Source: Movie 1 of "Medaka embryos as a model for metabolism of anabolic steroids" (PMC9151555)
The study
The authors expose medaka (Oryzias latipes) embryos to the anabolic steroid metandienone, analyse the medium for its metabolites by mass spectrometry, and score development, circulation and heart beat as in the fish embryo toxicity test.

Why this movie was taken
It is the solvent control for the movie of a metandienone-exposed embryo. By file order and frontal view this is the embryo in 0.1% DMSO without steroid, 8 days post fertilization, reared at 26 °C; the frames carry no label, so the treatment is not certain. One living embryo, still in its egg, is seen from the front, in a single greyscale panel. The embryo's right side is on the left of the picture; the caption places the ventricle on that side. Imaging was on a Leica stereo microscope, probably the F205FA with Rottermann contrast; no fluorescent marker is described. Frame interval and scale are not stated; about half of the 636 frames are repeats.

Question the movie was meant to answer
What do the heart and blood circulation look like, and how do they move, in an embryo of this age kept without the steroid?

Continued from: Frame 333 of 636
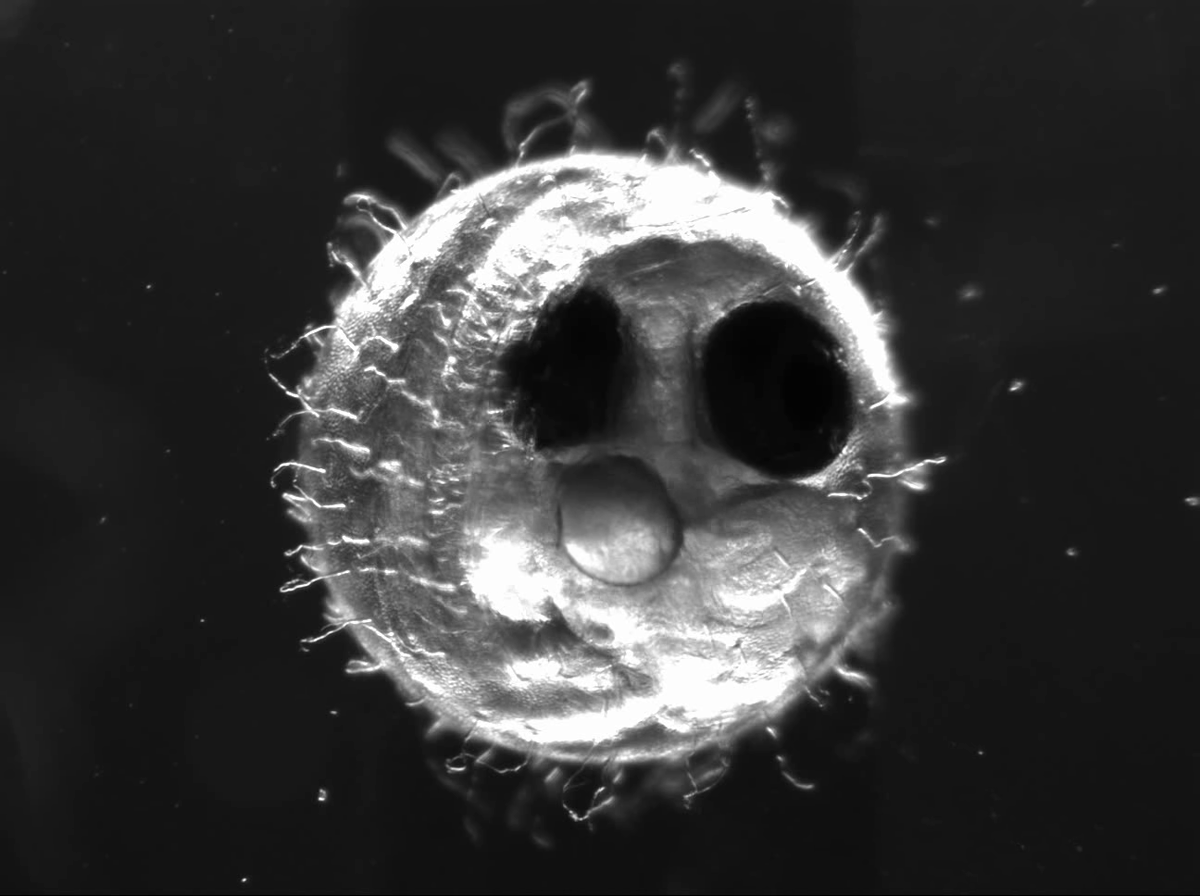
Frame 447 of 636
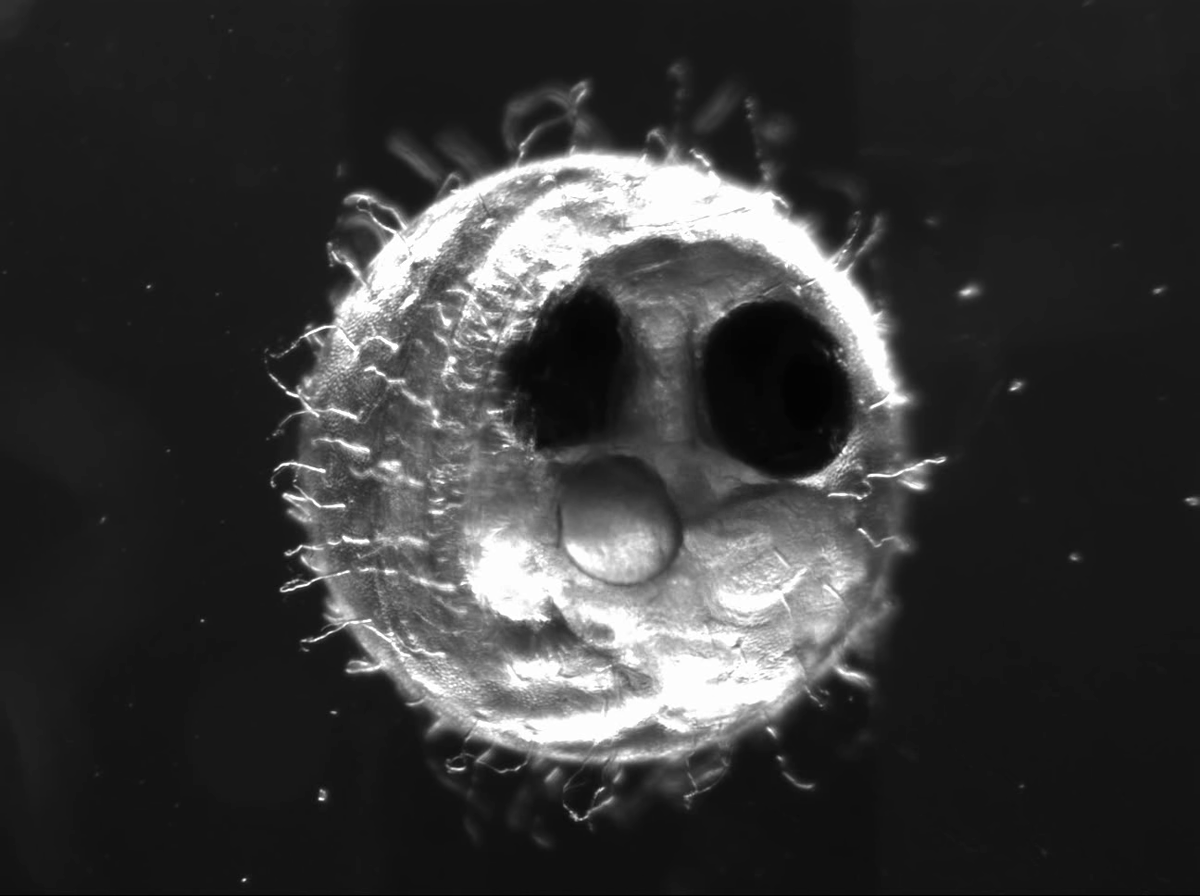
The heart keeps pumping in a stable rhythm, and blood keeps returning to it at an unchanged pace after several more beats. The dark tissue below the left eye pales as the midline shadow appears within about two distinct images; the shadow then clears more slowly, and the left side darkens over the second half of the cycle. One round still takes about 16 movie frames. Both regions reach the same darkest and palest levels as in earlier beats, so neither chamber shows a visible loss of excursion.

The quick transfer and slower clearing repeat what the last sampled beats suggested. This supports an atrium that fills passively from the yolk veins and contracts into the ventricle, with one ventricular filling for each atrial emptying, although a rocking wall is not excluded. Cells in the curved yolk vein still run toward the heart, and those in the vessels between muscle segments still run inward. The pericardial region has not swollen, and no lasting dark pool has formed on the inflow side. The outflow into the bulbus arteriosus stays hidden, so ejected volume remains untested.

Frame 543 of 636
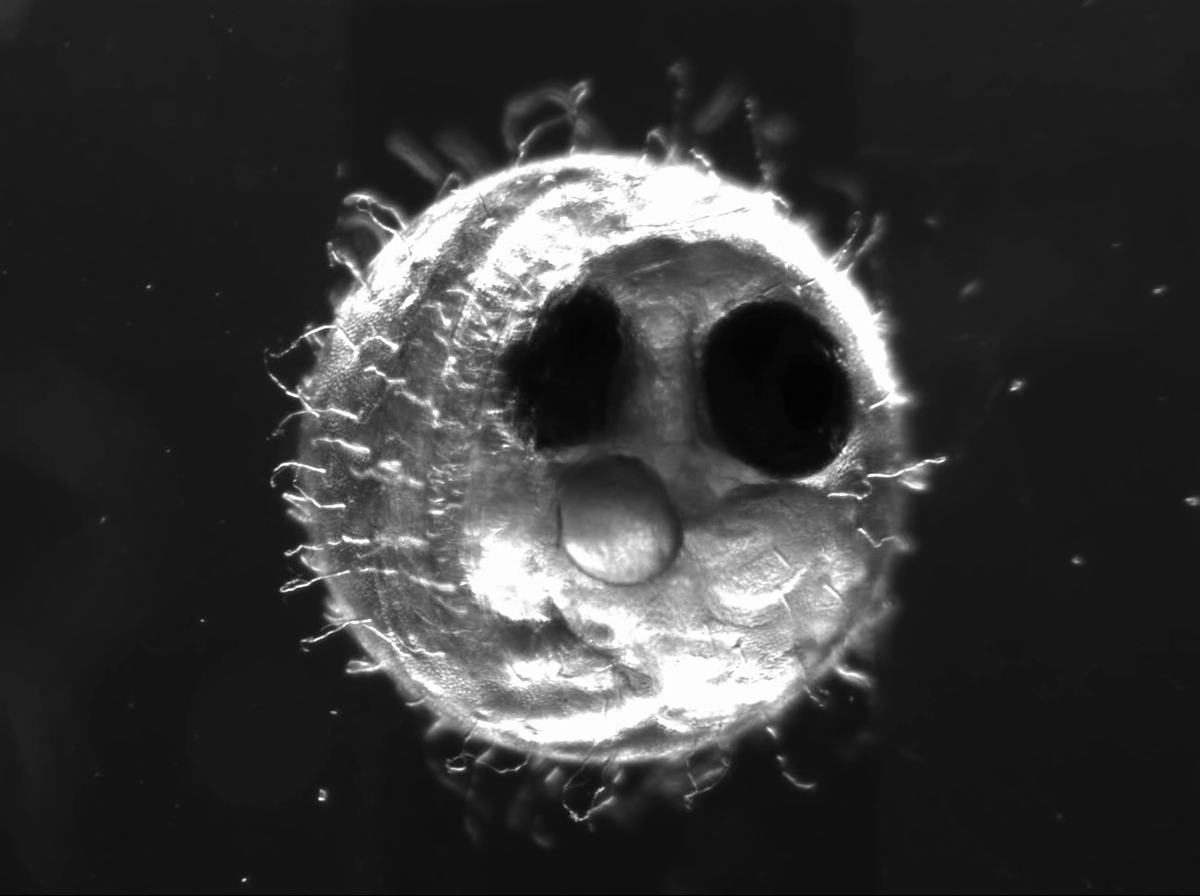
The heart is still beating steadily after several more beats, and venous return is still being drawn in. The pericardial region has not swollen, no dark pool persists on the inflow side, and the embryo has not turned or twitched. One beat still spans about 16 movie frames.

In each beat the wedge between snout and oil droplet clears, the tissue under the arched fold then darkens, and it pales again just as the wedge reappears. If both shadows are blood, this order fits venous return filling the atrium on the embryo's left and atrial contraction passing it to the ventricle nearer the midline. The two regions alternate one for one, which is what regular atrioventricular coupling would look like. A sinus venosus emptying into an atrium could give a similar order, but the caption's placing of the ventricle on the embryo's right favours atrium and ventricle. Cells in the yolk vein, the axial vessel of the flank and the vessels between muscle segments keep their earlier directions, so the circuit is perfused on both its arterial and venous sides.

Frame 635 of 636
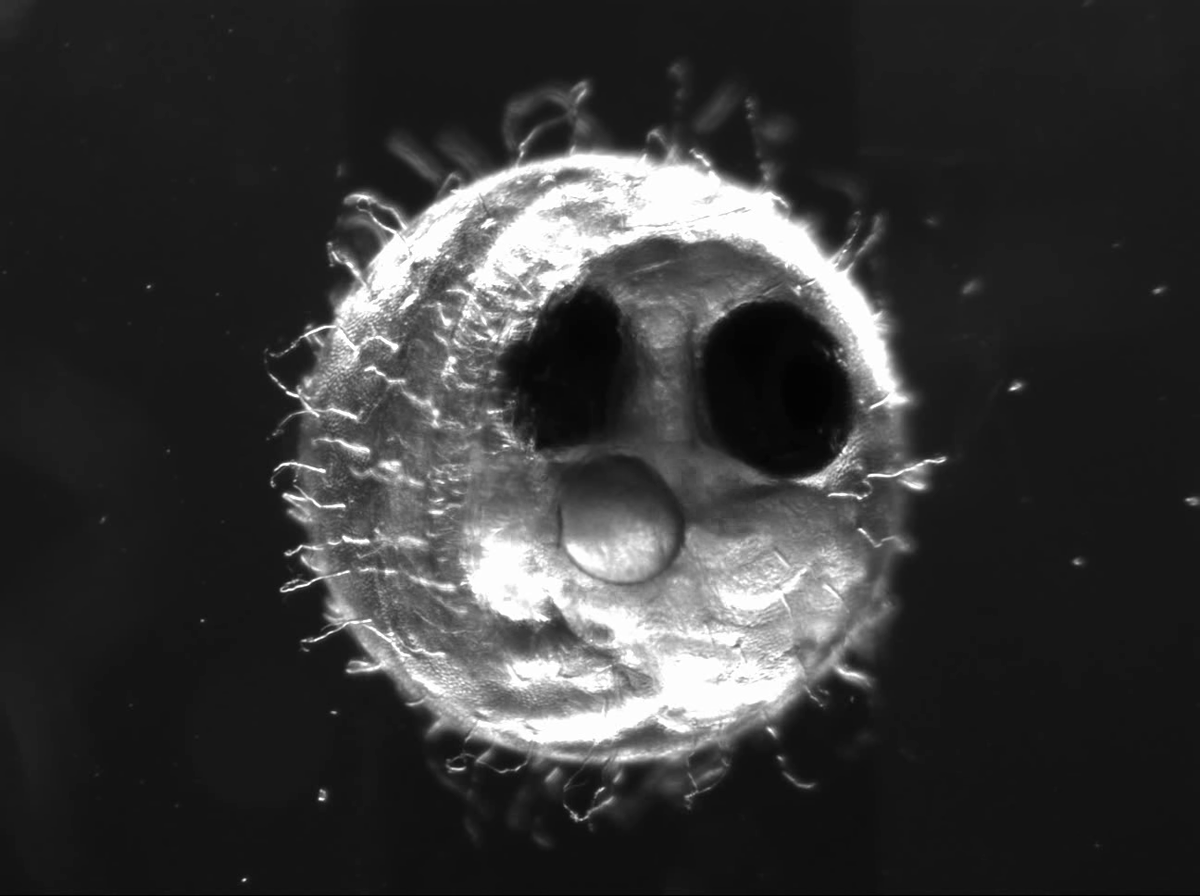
The heart is still beating regularly at the end of the movie, again with about 16 movie frames to a beat. The tissue under the arched fold is dark now and the midline is only beginning to darken, so the atrium on the embryo's left is probably full and just starting to empty into the ventricle. A few images earlier the ventricle's shadow had shrunk and cleared while the atrial side filled. A heart wall swinging under the pericardium or yolk surface could add to this shading, but the fixed order of the two regions suits two chambers beating in turn.

Blood still flows toward the heart in the curved yolk vein, and cells still run inward between the muscle segments. The embryo lies still, with no obvious pericardial swelling or persistent pool of blood, which argues against gross backing up of blood. As a probable solvent control, the embryo shows a sustained beat, one ventricular filling for each atrial emptying, and perfused yolk and trunk vessels without obvious oedema. Ejected volume remains unresolved, and heart rate needs the missing frame interval.

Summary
This near-hatching medaka embryo supports itself inside the chorion with a steadily beating heart and a working circulation. Yolk veins return blood to the atrium, the ventricle receives it, and arteries carry it to the body. In this movie two neighbouring regions beneath the head darken in turn. Tissue under the arched fold on the embryo's left, probably the atrium, darkens slowly and pales abruptly; at that moment the region between snout and oil droplet, probably the ventricle, darkens, holds, and then clears more gradually (frames 3–17). After the first image, which was taken well before the rest, about 39 cycles follow, each about 16 frames long, with no pause, slowing or loss of excursion.

Blood cells are visible in motion. They stream toward the heart in a curved yolk vein, run in pulses along an axial vessel of the flank, creep along its dorsal edge, and turn inward between the muscle segments. The pericardial region does not visibly swell and no dark pool persists. The oil droplet barely moves and is not a beating chamber.

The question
The movie answers most of the question. The heart beats beneath the head, with one midline darkening for each left-sided paling, as expected of an atrium on the embryo's left filling a ventricle nearer the midline; the caption also puts the ventricle on the embryo's right. Frames 3–17 show about one cycle, and frames 121, 235, 333, 447, 543 and 635 and the kymograph show that it persists. Circulation is present on the yolk and in the flank throughout.

The outflow tract is hidden, so ejected volume is unknown, and a rocking wall may add to the shading. Heart rate needs the frame interval; other medaka at 8 days and 26–28 °C averaged about 132 beats per minute (PMC11346936). The paper's other frontal movie, by its caption a steroid-exposed embryo, shows a narrow, tube-like heart and no comparable streams of cells in yolk or flank. One embryo of each kind cannot establish an effect, but the contrast fits a failure of heart development and perfusion.

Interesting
The beat is very even: intervals vary by only about 2% around 16.2 frames. This could mean stable pacemaking near the sinus venosus with little autonomic modulation. The regularity is secure, but with about eight images per beat even this small spread may be sampling error. High-speed imaging before and after adrenergic or cholinergic blockers would test it.

The two chambers have opposite asymmetries. The atrial side fills slowly and empties fast, while the ventricular side fills fast and clears more slowly. This could mean that ventricular filling depends mainly on atrial contraction at this age. The timing is well supported across 39 beats; that the shadows are blood volume is not. Labelled red cells and myocardium, imaged together at high speed, would test it.

Yolk-vein flow never stops but pulses: it is slowest around atrial contraction and about half as fast again late in atrial refilling. The heart may draw blood in as the atrium relaxes, or a brief backward pressure may slow it at contraction. The pulsing is fairly secure, its cause a guess. Velocity traces in the vein with the atrium paced or briefly arrested would separate these.

